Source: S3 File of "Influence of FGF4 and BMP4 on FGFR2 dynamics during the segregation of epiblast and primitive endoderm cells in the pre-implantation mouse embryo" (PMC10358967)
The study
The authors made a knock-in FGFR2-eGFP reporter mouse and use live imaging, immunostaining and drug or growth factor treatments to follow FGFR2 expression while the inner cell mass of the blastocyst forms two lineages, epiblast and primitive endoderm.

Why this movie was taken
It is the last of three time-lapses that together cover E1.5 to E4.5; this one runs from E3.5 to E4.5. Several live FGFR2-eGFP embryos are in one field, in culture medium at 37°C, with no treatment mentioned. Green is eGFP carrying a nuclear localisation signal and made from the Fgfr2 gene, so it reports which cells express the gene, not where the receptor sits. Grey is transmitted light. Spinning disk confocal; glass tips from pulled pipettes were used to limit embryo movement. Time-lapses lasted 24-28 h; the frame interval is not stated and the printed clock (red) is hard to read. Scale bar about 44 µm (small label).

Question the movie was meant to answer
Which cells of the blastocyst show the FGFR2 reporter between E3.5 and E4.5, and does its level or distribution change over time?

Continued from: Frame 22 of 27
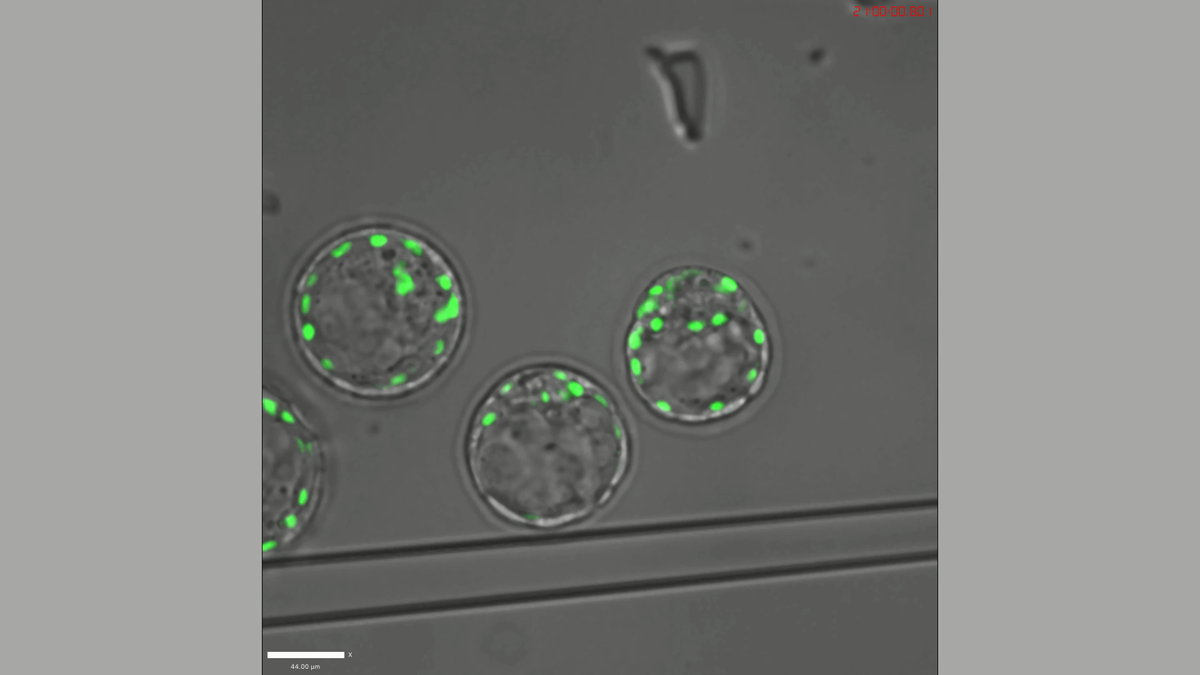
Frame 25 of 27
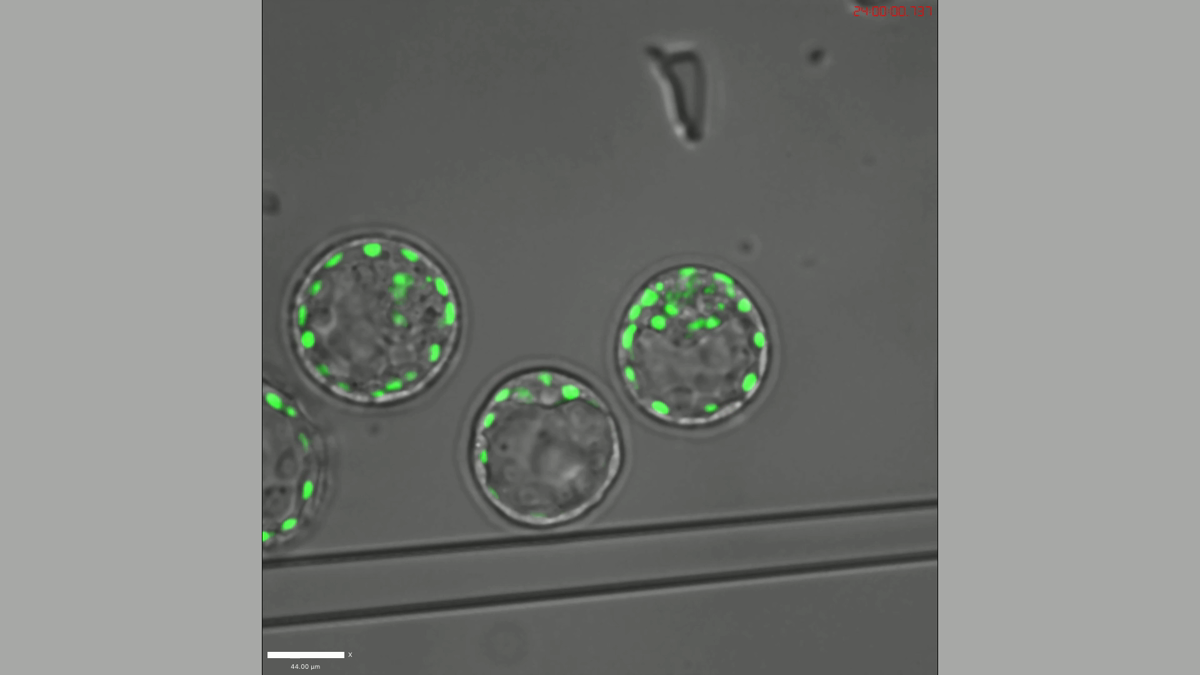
The right embryo keeps its row of Fgfr2-expressing cells along the blastocoel as its cavity expands, so the row is not just a moment of favourable refilling. About three bright nuclei hold that border in every frame, though their spacing changes, which fits primitive endoderm precursors settling there. Sorting looks incomplete: the row has gaps, another positive nucleus sits just above it, and by the end dim, small spots dot the tissue I described as mostly dark. These may be unsorted precursors, cells with low expression, dying fragments or out-of-plane nuclei.

The middle embryo partly collapses, its mural trophectoderm crumpling opposite the inner cell mass, then rounds up by the next frame without regaining its earlier diameter. Its strongest nuclei lie along the outer edge of the thin cap, fitting polar trophectoderm, and no comparable row faces its cavity; that could reflect plane or slower development. The left embryo's interior patch resolves intermittently into two signals, supporting overlapping inner-cell nuclei.

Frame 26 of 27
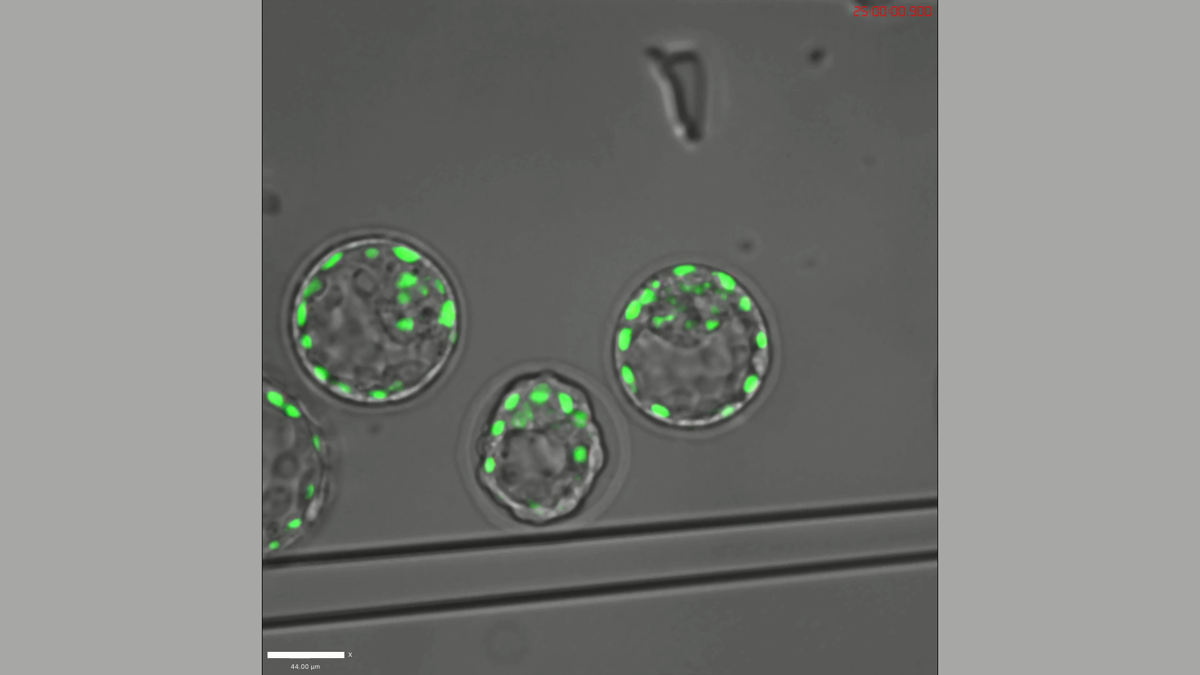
The middle embryo's trophectoderm has leaked again: within one frame its blastocoel shrinks, its width drops from about 85 to 70 µm, and the unstretched mural cells scallop away from the zona pellucida. Its length barely changes, so this is a partial collapse. As tension falls, the cell cap thickens and Fgfr2-expressing nuclei crowd along its outer edge, while a dimmer patch deeper in the cap is a candidate inner cell. New expression need not be invoked.

The left embryo's interior signal now separates into about three nuclei, strung along what looks like the cavity-facing side of its inner cell mass, with fainter ones toward the wall. This is its best evidence yet for primitive endoderm precursors.

The right embryo's row weakens as its inner cell mass bulges into the cavity: the remaining nuclei are smaller and patchier, with a dark strip beneath some. My claim that three bright nuclei hold that border was therefore too firm; plane shift is likelier than lost expression, but a settled layer is unproven.

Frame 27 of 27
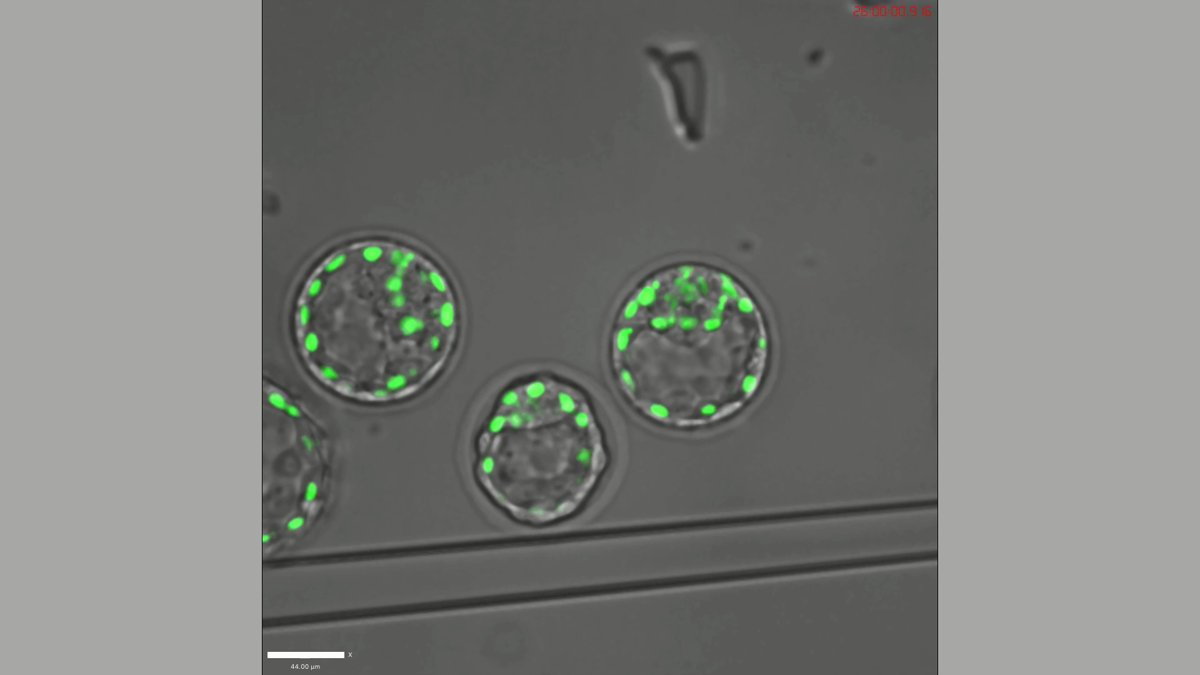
The right embryo's Fgfr2-expressing cells again line the blastocoel: three compact, bright nuclei sit along the inner cell mass border, which has flattened from its previous bulge. Their return within one frame supports a plane shift, rather than lost expression, as the cause of the earlier weakening. Most are probably primitive endoderm precursors. Dimmer, irregular signals remain between this row and the polar trophectoderm, so sorting may be incomplete, although overlapping, dying or out-of-plane nuclei could also contribute.

The left embryo keeps its string of interior reporter nuclei, which strengthens the case for Fgfr2-positive inner cells. The middle embryo widens slightly and its scallops soften, so its trophectoderm is probably beginning to reseal and refill; a dim patch beside its cavity border is its only good candidate.

The reporter is now at its strongest in the left and right embryos, about eight and five times its level at 9 h, although both are expanded at both times. This gain is far larger than the frame-to-frame flicker and probably reflects lasting Fgfr2 expression with build-up of stable eGFP. The movie thus ends with Fgfr2 strong in trophectoderm and concentrated among cavity-facing inner cells in at least one embryo, but with no continuous layer and no lineage marker to confirm identity.

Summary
Blastocysts expand because the trophectoderm pumps sodium inward and water follows, while tight junctions hold the fluid in. From other work, epiblast-derived FGF4 meanwhile promotes primitive endoderm fate through FGFR1 and FGFR2 [PMC9667143]. The printed clock advances one hour per frame, so the 27 frames cover 26 h.

The embryos began with clear cavities and no detectable reporter in a differently focused first frame. By 1 h (frame 2), Fgfr2 reporter marked trophectoderm in all of them, probably revealed by refocusing. From 6 h (frame 7), the embryos independently collapsed and refilled; the left one emptied most deeply at 12 h (frame 13) and was taut again about three hours later. Through these cycles the reporter rose steadily, in brightness and in the number of visible nuclei. Candidate Fgfr2-positive inner cells appeared by frames 8–17 and persisted in the left embryo from frame 18. In the right embryo, a faint cavity-facing row at 19 h (frame 20) sharpened at 21 h (frame 22), weakened at frame 26 and returned at 27, consistent with primitive endoderm precursors. The left embryo gained a string of interior nuclei, while the middle ended partly collapsed, with only a dim candidate.

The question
Largely answered for level, partly for identity. Trophectoderm clearly expresses Fgfr2, both mural and, most likely, polar (frames 2, 8, 17, 22, 27). Some inner cells probably express it too, increasingly seen at or near the cavity-facing side (right embryo, frames 20, 22–25 and 27; left, 18–27), while much of the right embryo's cell mass was dark at frame 22. This fits primitive endoderm, but no lineage marker confirms it and no continuous layer forms. Reporter level increases: between frames 10 and 27, signal in the plane rises about eightfold in the left embryo and fivefold in the right, both expanded at each time, and about fourfold in the middle one by frame 25, before its last collapse. Visible nuclei in the left embryo go from about two early on to about seventeen. The transmitted background stays steady, and the brightest nuclei saturate the display, so these ratios are probably low. Crowding and plane shifts explain hourly jumps but not this trend. Because eGFP is stable, accumulation need not mean that transcription itself is rising, and sorting movements were not tracked.

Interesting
1. Embryos collapse and refill out of step. Leakage through junctions, perhaps during mitosis, could limit cavity pressure and influence inner-cell sorting. The cycles are clear; their cause and effect are unknown. Image junction and chromatin reporters, vary light dose, and manipulate pressure while tracking lineages.

2. Mural trophectoderm expresses Fgfr2 even far from the inner cell mass, the presumed FGF4 source. Receptor expression may therefore not need close contact with that source, with ligand supply restricting the response. The pattern is convincing; the signalling inference is speculative. Combine the reporter with a live ERK sensor, and test Fgf4-null embryos.

3. Dim, irregular signals remain between the right embryo's row and its polar trophectoderm at frame 27, and the middle embryo has no comparable row and the smallest reporter gain while expanded. These could be unsorted or dying precursors and slower development, respectively. My confidence is low, because one plane could mislead. Track whole embryos in three dimensions with a nuclear marker, then stain for GATA6, SOX17, NANOG and cleaved caspase-3.

